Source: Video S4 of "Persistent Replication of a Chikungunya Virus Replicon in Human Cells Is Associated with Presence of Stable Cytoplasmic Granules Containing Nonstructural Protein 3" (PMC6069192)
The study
The authors made human HuH-7 liver carcinoma cells that carry a noncytotoxic CHIKV replicon over the long term. The replicon encodes nsP3 fused to a SNAP tag, plus ZsGreen as a reporter. They use high-resolution microscopy to study where nsP3 is and how it behaves.

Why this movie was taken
It is part of the live-cell analysis of nsP3-containing structures. Living cells at 37°C were labelled with the red SNAP dye BG-TMR-Star and filmed in a single plane by instant structured illumination microscopy (iSIM), one image every 88 ms. Grayscale is SNAP-nsP3. The movie is a series of cropped, zoomed-in clips for Tracks 4 to 7, with the hand-drawn coloured track overlaid or hidden ("Track X hidden"). Clips were deconvolved and smoothed, and contrast was set separately for each, so brightness cannot be compared between clips. The printed clock gives the time within a clip. Scale bar 2 µm.

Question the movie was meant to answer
Do nsP3-containing objects change position over seconds, and if so, how, how far and how fast, and do objects in the same field behave alike?

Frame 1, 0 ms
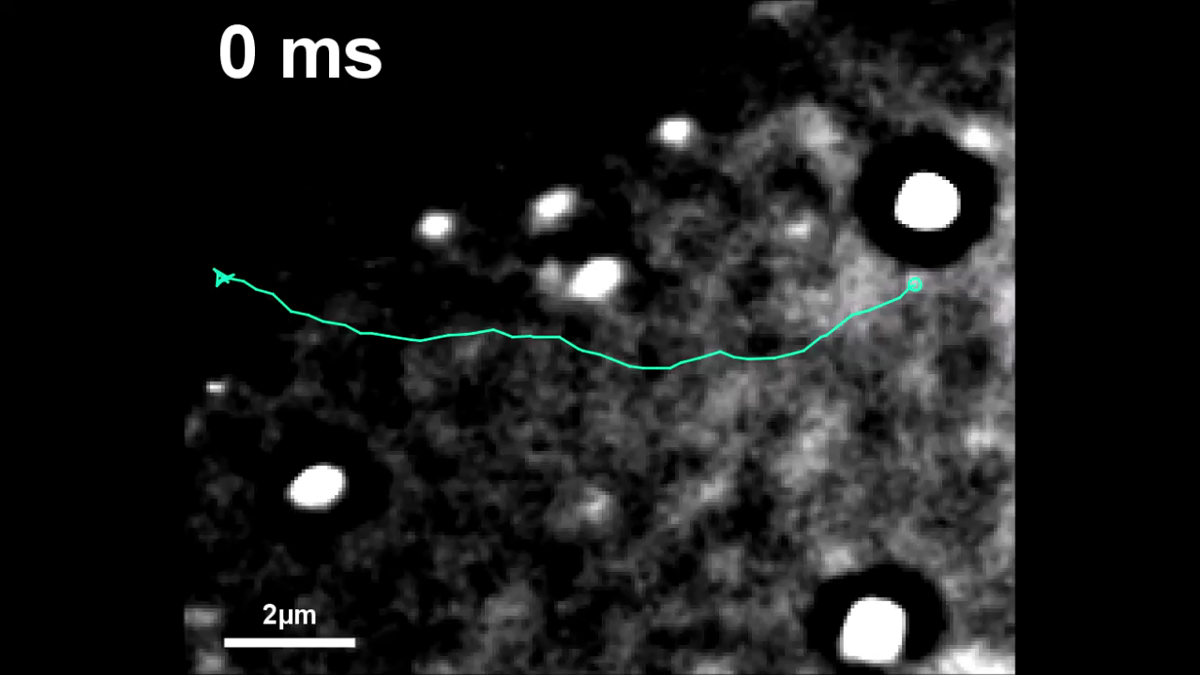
This HuH-7 liver cell carries a chikungunya replicon that makes its own RNA without killing the host, so SNAP-nsP3 is made continuously. In alphaviruses generally, nsP3 joins nsP1, nsP2 and nsP4 in membrane-bound replication complexes, and it also forms cytoplasmic granules by binding host proteins such as G3BP through its hypervariable tail. The label marks nsP3 alone, so it cannot tell these two kinds of structure apart.

At this moment nsP3 is split between compact bodies and a fainter, mottled cytoplasmic pool. Three bodies, two of them about 1 µm across, sit within the cytoplasm, while several smaller ones lie along the thin, dim margin that is probably the cell edge. The black rings around the largest bodies are probably a deconvolution effect, not nsP3-free cytoplasm.

The experiment asks whether these bodies stay anchored, jiggle by diffusion in crowded cytoplasm, or are carried by motors along the cytoskeleton. The overlaid Track covers roughly 11 µm between the interior and the periphery. Such a long, gently curving path would suit directed transport better than diffusion, but it was drawn from the whole clip, so this single frame shows no motion yet. The neighbouring bodies will provide the comparison.

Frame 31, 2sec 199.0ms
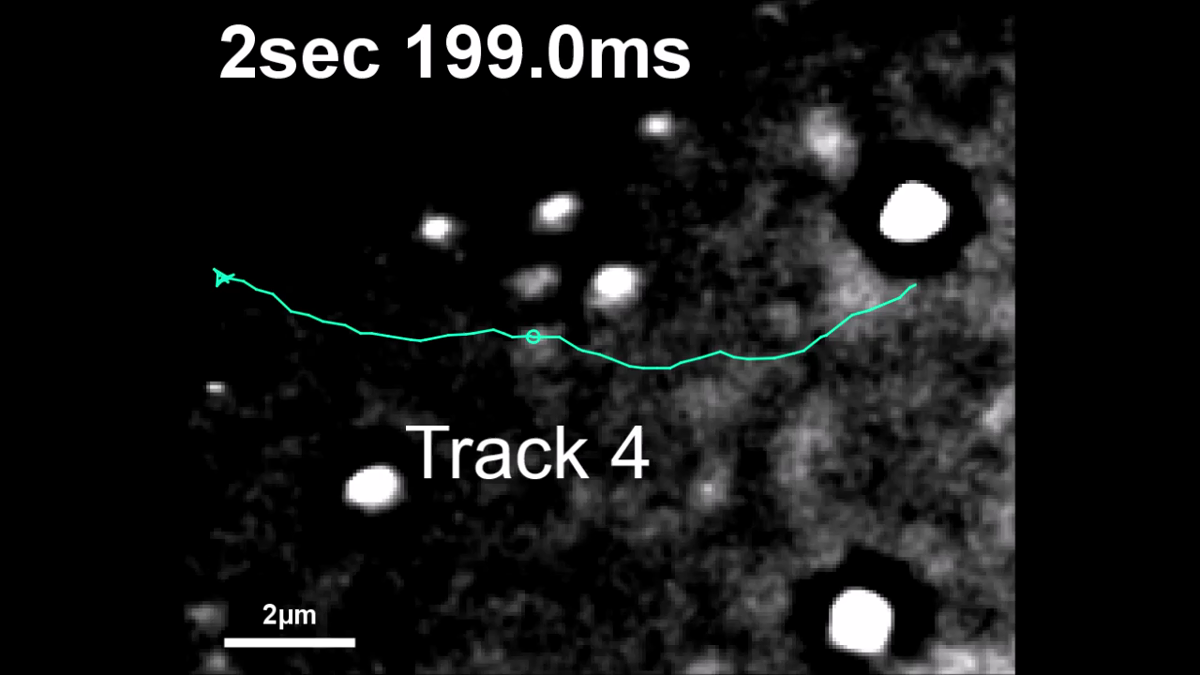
The Track 4 object is probably being carried by a motor. Its marker runs about 6 µm from beside the large interior body toward the dim margin in 2.2 s, at a nearly constant 2.8 µm/s with no pause or reversal. Diffusion in crowded cytoplasm would not give such a steady heading. The speed is high even for microtubule transport: in cultured neurons, vesicles in the KIF1A pathway average about 1.4 µm/s and peak near 2.5 µm/s (PMC5132087). If the dim margin is the cell edge, outward travel would suggest kinesin, but neither the edge nor any motor is labelled. The object is faint against the cytoplasmic nsP3, so this reading leans on the authors' tracking.

The neighbours rule out whole-cell drift. The two large interior bodies shift only about 0.25 µm, and two of the margin bodies hardly move, perhaps tethered. The isolated body in the thinner region travels about 0.9 µm the opposite way, at roughly 0.4 µm/s, so it may be on slower transport. Another margin body and its faint companion also move apart, which need not mean fission.

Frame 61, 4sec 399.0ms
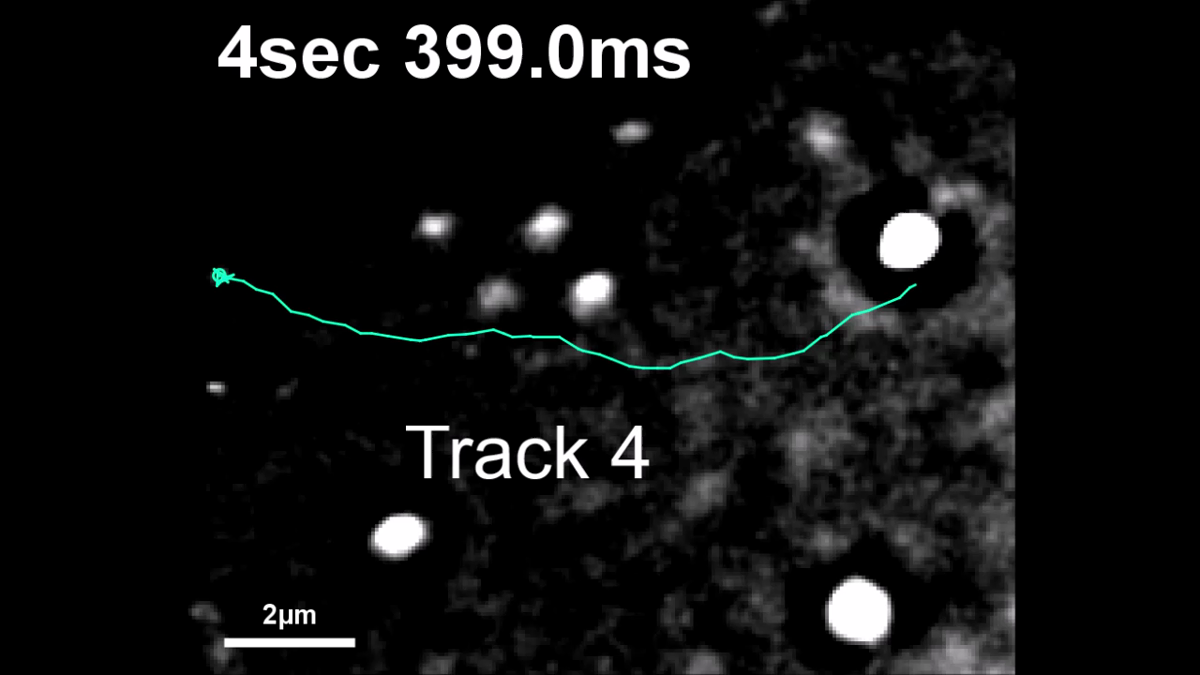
The Track 4 object finishes its outward run and then stops abruptly, as cargo would if it reached a microtubule end, was captured at the periphery or lost its motor. Its marker covers another 4.7 µm or so at 2-3 µm/s until about 4.0 s, then advances barely 0.1 µm in the last 0.35 s. The track's knotted end suggests it now jiggles in a small area. With no slowing beforehand, a switch from transport to confinement fits better than gradual drag, although the object itself is hard to see beneath the marker.

The neighbours follow different rules. The isolated body changes heading near 3.2 s and moves partly inward at about 0.5 µm/s, perhaps by switching filament or being pushed by moving cytoplasm. The upper large body, nearly still before, shifts about 0.4 µm toward the lower one. Several margin bodies creep 0.3-0.7 µm in a similar direction, hinting at local flow or a shared scaffold, while the outermost of that cluster stays put, probably anchored.

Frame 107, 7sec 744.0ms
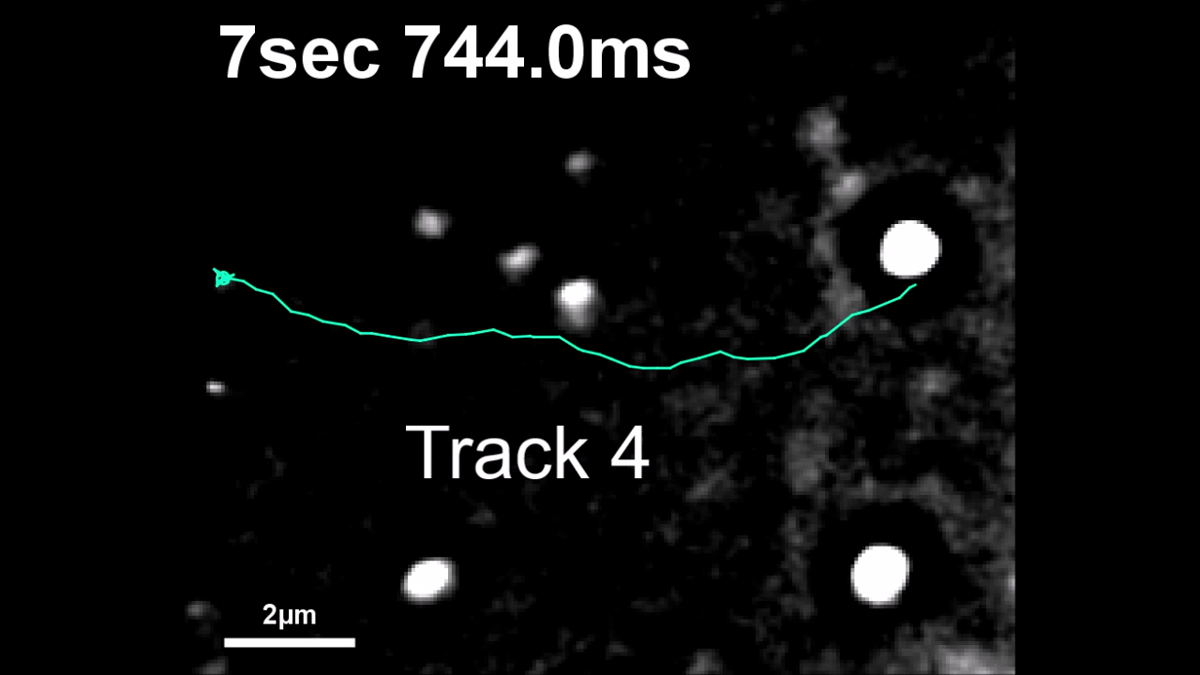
The Track 4 object stays confined after its long run. For 3.3 s its marker jiggles within about 0.2 µm, without drifting back inward, which favours capture or tethering at the periphery over free diffusion.

Meanwhile the neighbours move in short episodes. Two margin bodies that had already crept 0.3 and 0.7 µm travel farther after about 5.5 s in roughly the same direction, covering 0.9 and 0.7 µm at up to about 0.5 µm/s, while the outermost stays within 0.1 µm. This supports a local pull or shared scaffold rather than flow sweeping the whole cluster. The isolated body creeps about 0.8 µm, then almost halts near 6.7 s. The lower large body now shifts 0.65 µm toward the upper one, which hardly moves, so large bodies are not fixed; slow pushing by surrounding organelles or cytoskeleton could explain this.

The faint margin body does not dissolve in place. It travels about 1.2 µm in the same direction while dimming, reaching the path the Track 4 object took, and is barely visible at the end; it is probably leaving the focal plane, although bleaching also contributes.

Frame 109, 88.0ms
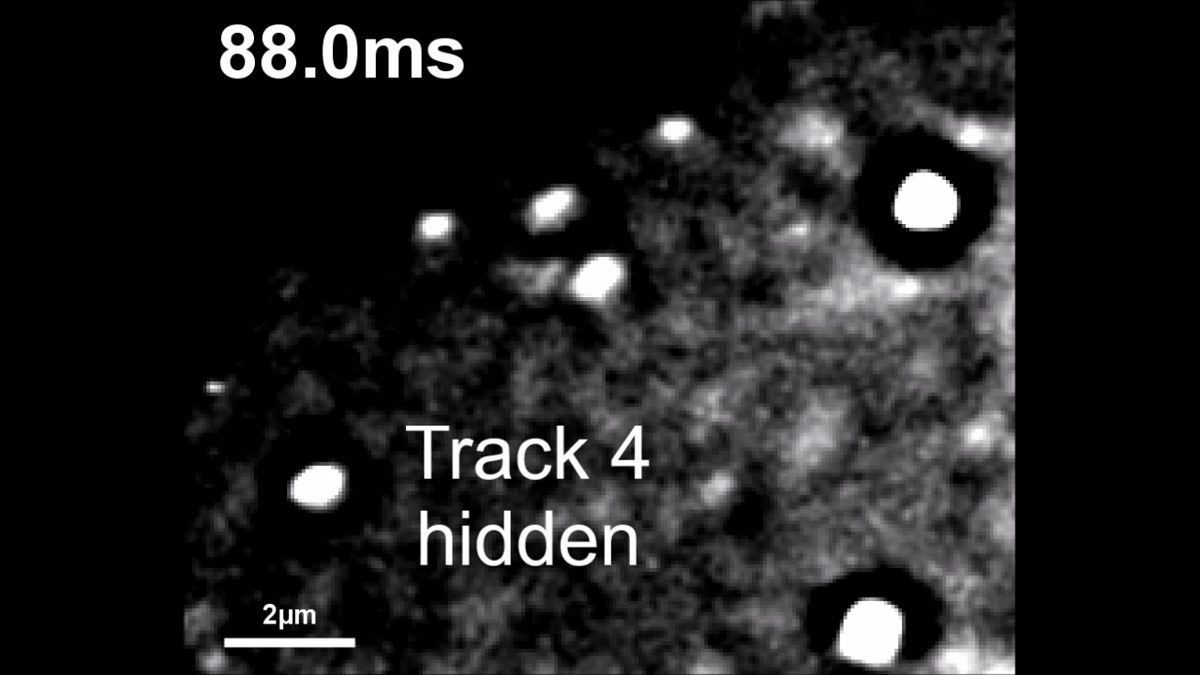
The clip has restarted without its overlay, so the jump back is not biology: the bodies have not returned to their starting places, and the Track 4 object is about to repeat its run. Unmasked, it is a compact nsP3 punctum, roughly 0.4 µm across, beside the upper large body where the track began. This strengthens the reading that a real structure was being followed, but one frame cannot show whether it budded from the large body or was merely passing.

Comparing this start with the earlier end gives net movement over about 7.7 s. The large bodies moved 0.8-0.9 µm in opposing directions, closing their gap by about 1.6 µm, so they drift slowly, probably pushed or pulled by surrounding cytoplasm. The isolated body moved about 2.2 µm, while the outermost of the margin cluster stayed within 0.1 µm. Whole-cell drift cannot explain this.

The cytoplasmic nsP3 is also brighter here; its later dimming probably reflects bleaching rather than nsP3 loss.

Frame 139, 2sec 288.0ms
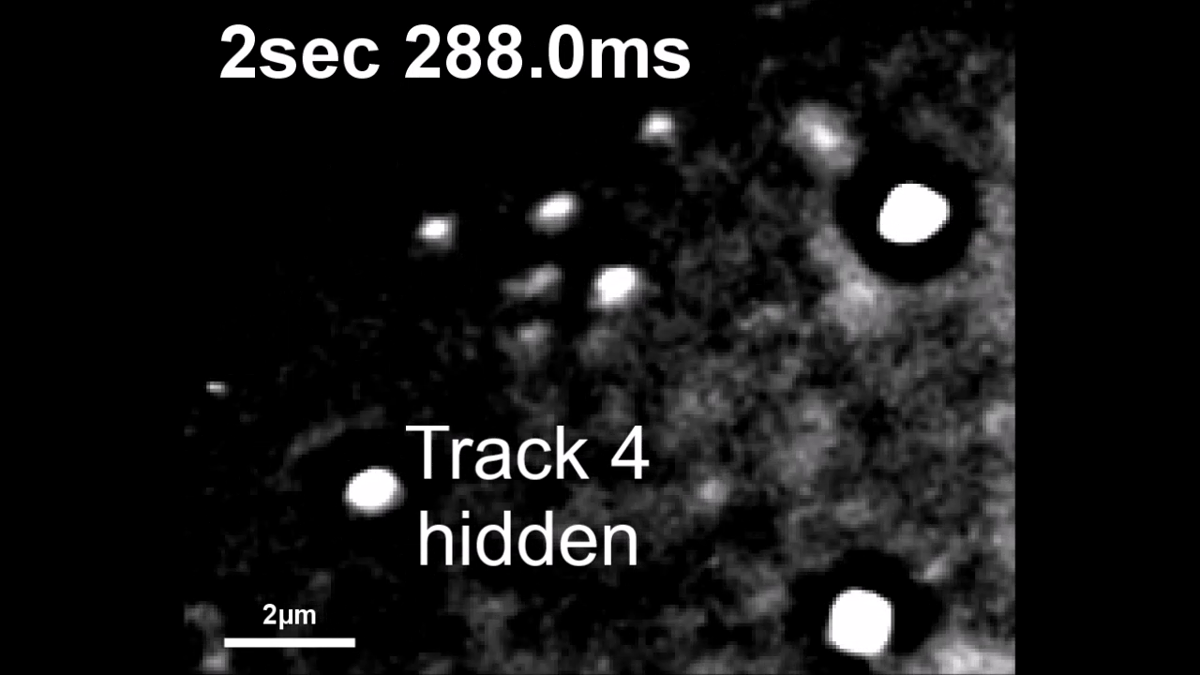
With the overlay gone, the nsP3 punctum itself can be followed, which strongly supports motor-driven outward transport. It leaves the side of the upper large body and covers about 0.8 µm in the first quarter second, then nearly vanishes into the mottled nsP3 of the thicker cytoplasm. It reappears as a distinct spot by 1.85 s, where the cell thins below the margin cluster, and advances another 1.1 µm or so by 2.3 s. The total is roughly 6 µm at 2.3-3 µm/s, always outward, so the earlier reading no longer rests on the authors' marker alone. The dim middle stretch probably reflects background and slight defocus rather than loss of nsP3.

The punctum passes about 1 µm from the brightest margin body without visibly pausing or merging, and no neighbour is swept along. That argues against cytoplasmic streaming and suggests a private track, probably a microtubule. A diffuse nsP3 patch stays beside the large body, so only a small, discrete package travels; whether it came from that body remains unresolved.

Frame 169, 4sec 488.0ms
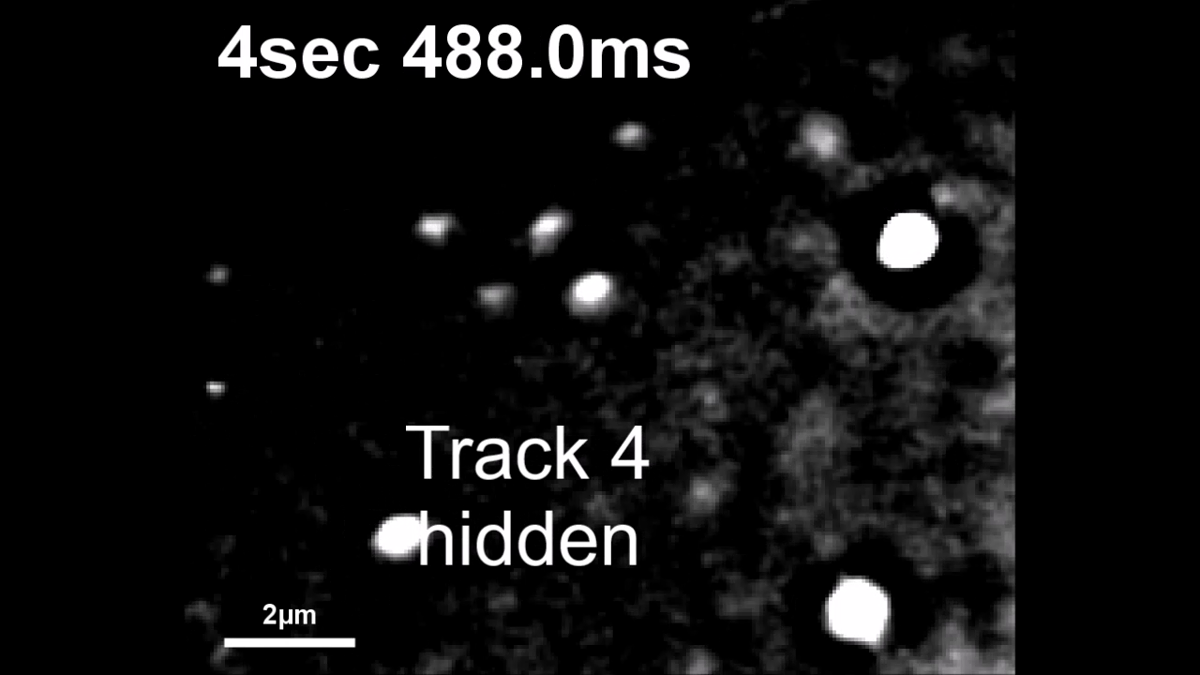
The nsP3 punctum itself now completes the fast outward run and arrests, so the abrupt stop belongs to a real structure, not just the tracking marker. It covers about 5 µm in 1.85 s, with each leg at roughly 2.3-3.3 µm/s, then moves only about 0.1 µm after 4.14 s. It was travelling at full speed just before, so a motor probably detached, ran out of filament or handed its cargo to a peripheral tether; rising viscous drag should have slowed it gradually.

Its path bends smoothly as it leaves the margin cluster, as cargo on a curved microtubule would. The punctum alternates between compact and hazy on the way, and is drawn into a short streak just before it stops, as fast motion within one exposure would do, but it remains discrete.

Four margin bodies meanwhile creep 0.3-0.7 µm, the faint one farthest, while the outermost stays fixed, the upper large body shifts about 0.4 µm and the isolated body turns near 3.2 s. Fast transport is therefore selective: other nsP3 bodies in this field use slower movement or remain anchored.

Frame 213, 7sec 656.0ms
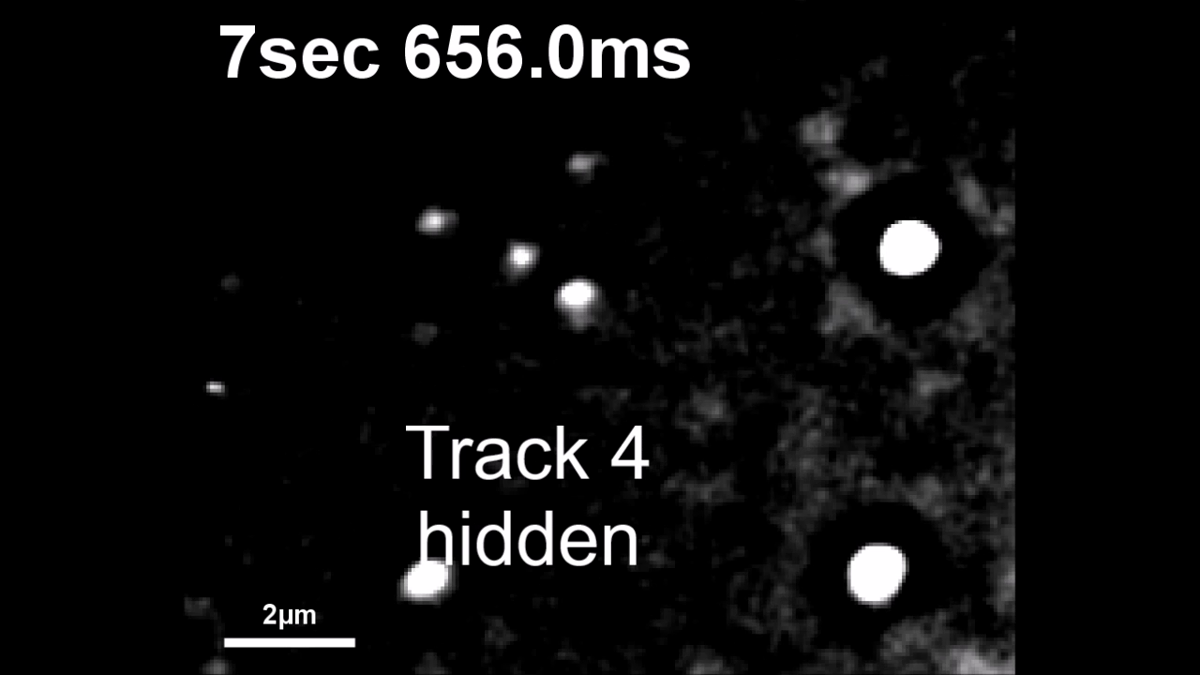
The Track 4 punctum stays captured at the periphery. Seen directly, it jiggles back and forth within about 0.2 µm for 3.2 s without an inward run, so the confinement seen earlier belongs to the nsP3 structure itself. It also dims considerably, probably through bleaching or a shift out of focus, since a faint spot remains.

The faint margin body moves about 1.2 µm at roughly 0.45 µm/s while dimming, almost disappears near 7.1 s, then remains faintly visible farther along its path. Over the whole clip it covers about 2 µm, ending on the route the fast punctum had used but at about a sixth of its speed.

Two other margin bodies share its heading, which runs along the dim margin rather than out across it, but start later, near 5.5 and 6 s, covering about 0.85 and 0.65 µm, while the outermost again stays put. Staggered starts beside a fixed neighbour fit slow transport or pulling along local filaments parallel to the edge better than one bulk flow. nsP3 bodies therefore share a cytoplasm but not one mode of motion: fast run, slow episodes or anchoring.

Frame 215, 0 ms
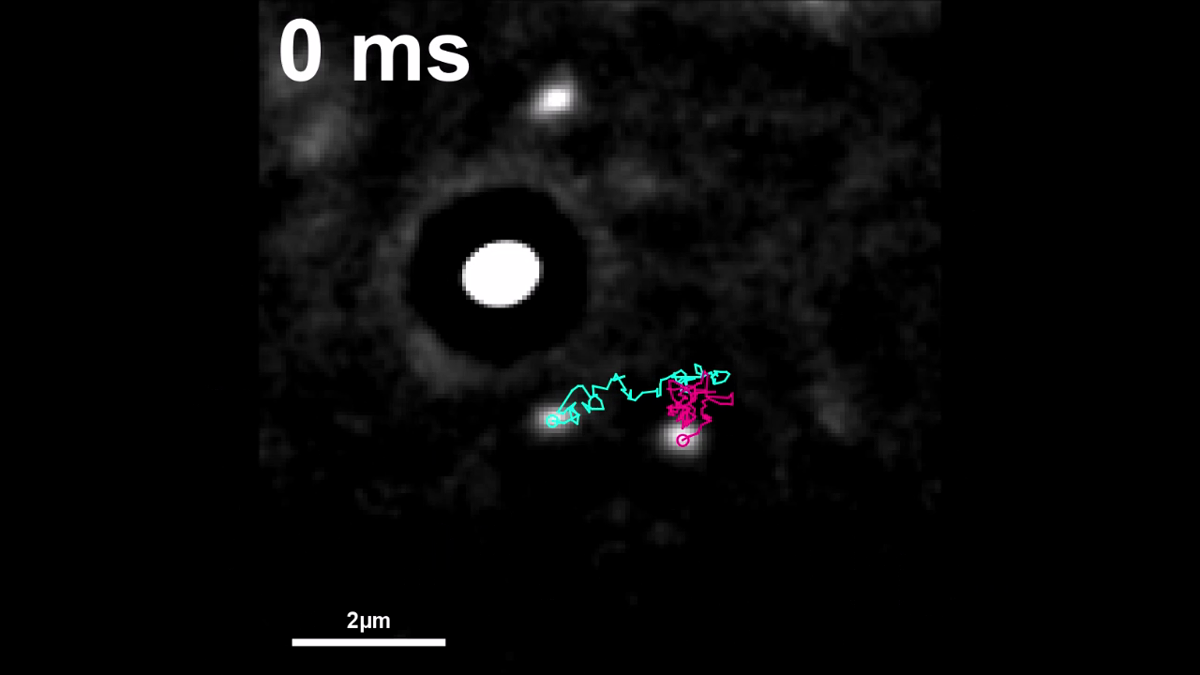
The movie now turns to another region, so nothing here continues Track 4, and brightness cannot be compared with it. The same kinds of nsP3 structure recur: one body about 1 µm across, three clear puncta roughly 0.5 µm wide, and a dim, mottled cytoplasmic pool. Two of the puncta, 1.7 µm apart, are tracked where that pool fades into a darker zone, perhaps thinner cytoplasm or the cell edge.

Their drawn paths predict behaviour unlike the long run of Track 4. One wanders about 2.3 µm toward its neighbour's territory, with knots and reversals, as might happen with brief motor pulls or back-and-forth transport between pauses. The other folds repeatedly within a patch about 0.8 µm across, suggesting confined diffusion or a loose tether. The paths overlap, but that does not show that the puncta meet, because the overlay does not give timing. This single frame shows no motion yet; the large body and the untracked punctum will serve as references for drift.

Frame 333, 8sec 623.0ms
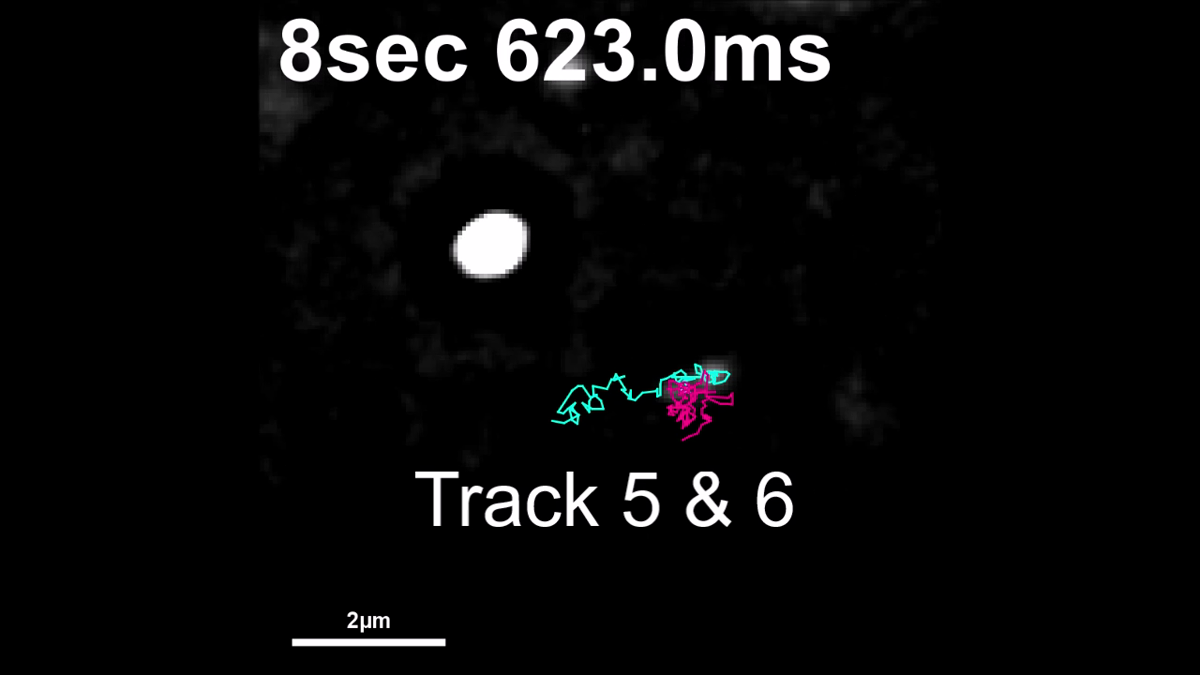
The two tracked puncta meet without lastingly fusing, then stay close to one another. One advances about 2.2 µm in 8.6 s, with net legs of 0.3-0.4 µm/s until they meet and less than 0.2 µm/s afterward. Up to about a second its path looks like diffusion, but beyond that it gains ground faster than diffusion would, so short motor pulls or a slow steady carry are likely, roughly tenfold slower than Track 4.

Its neighbour shifts about 0.9 µm in 2.8 s, then turns back and wanders locally. The pair come within about 0.2 µm near 4.2 s and cannot be told apart for most of a second, then remain within about 0.75 µm of each other and end about 0.5 µm apart. They may be loosely held together, share a small pocket of cytoplasm or lie at different depths; exchange of nsP3 cannot be judged.

The large body moves 0.3 µm in a similar direction in the first 2.8 s and then nearly stops, so local cytoplasmic movement may account for part of the neighbour's early excursion and weakens a purely tethered reading. The untracked punctum instead shifts back and forth, which argues against uniform drift. The general dimming probably reflects bleaching or defocus.

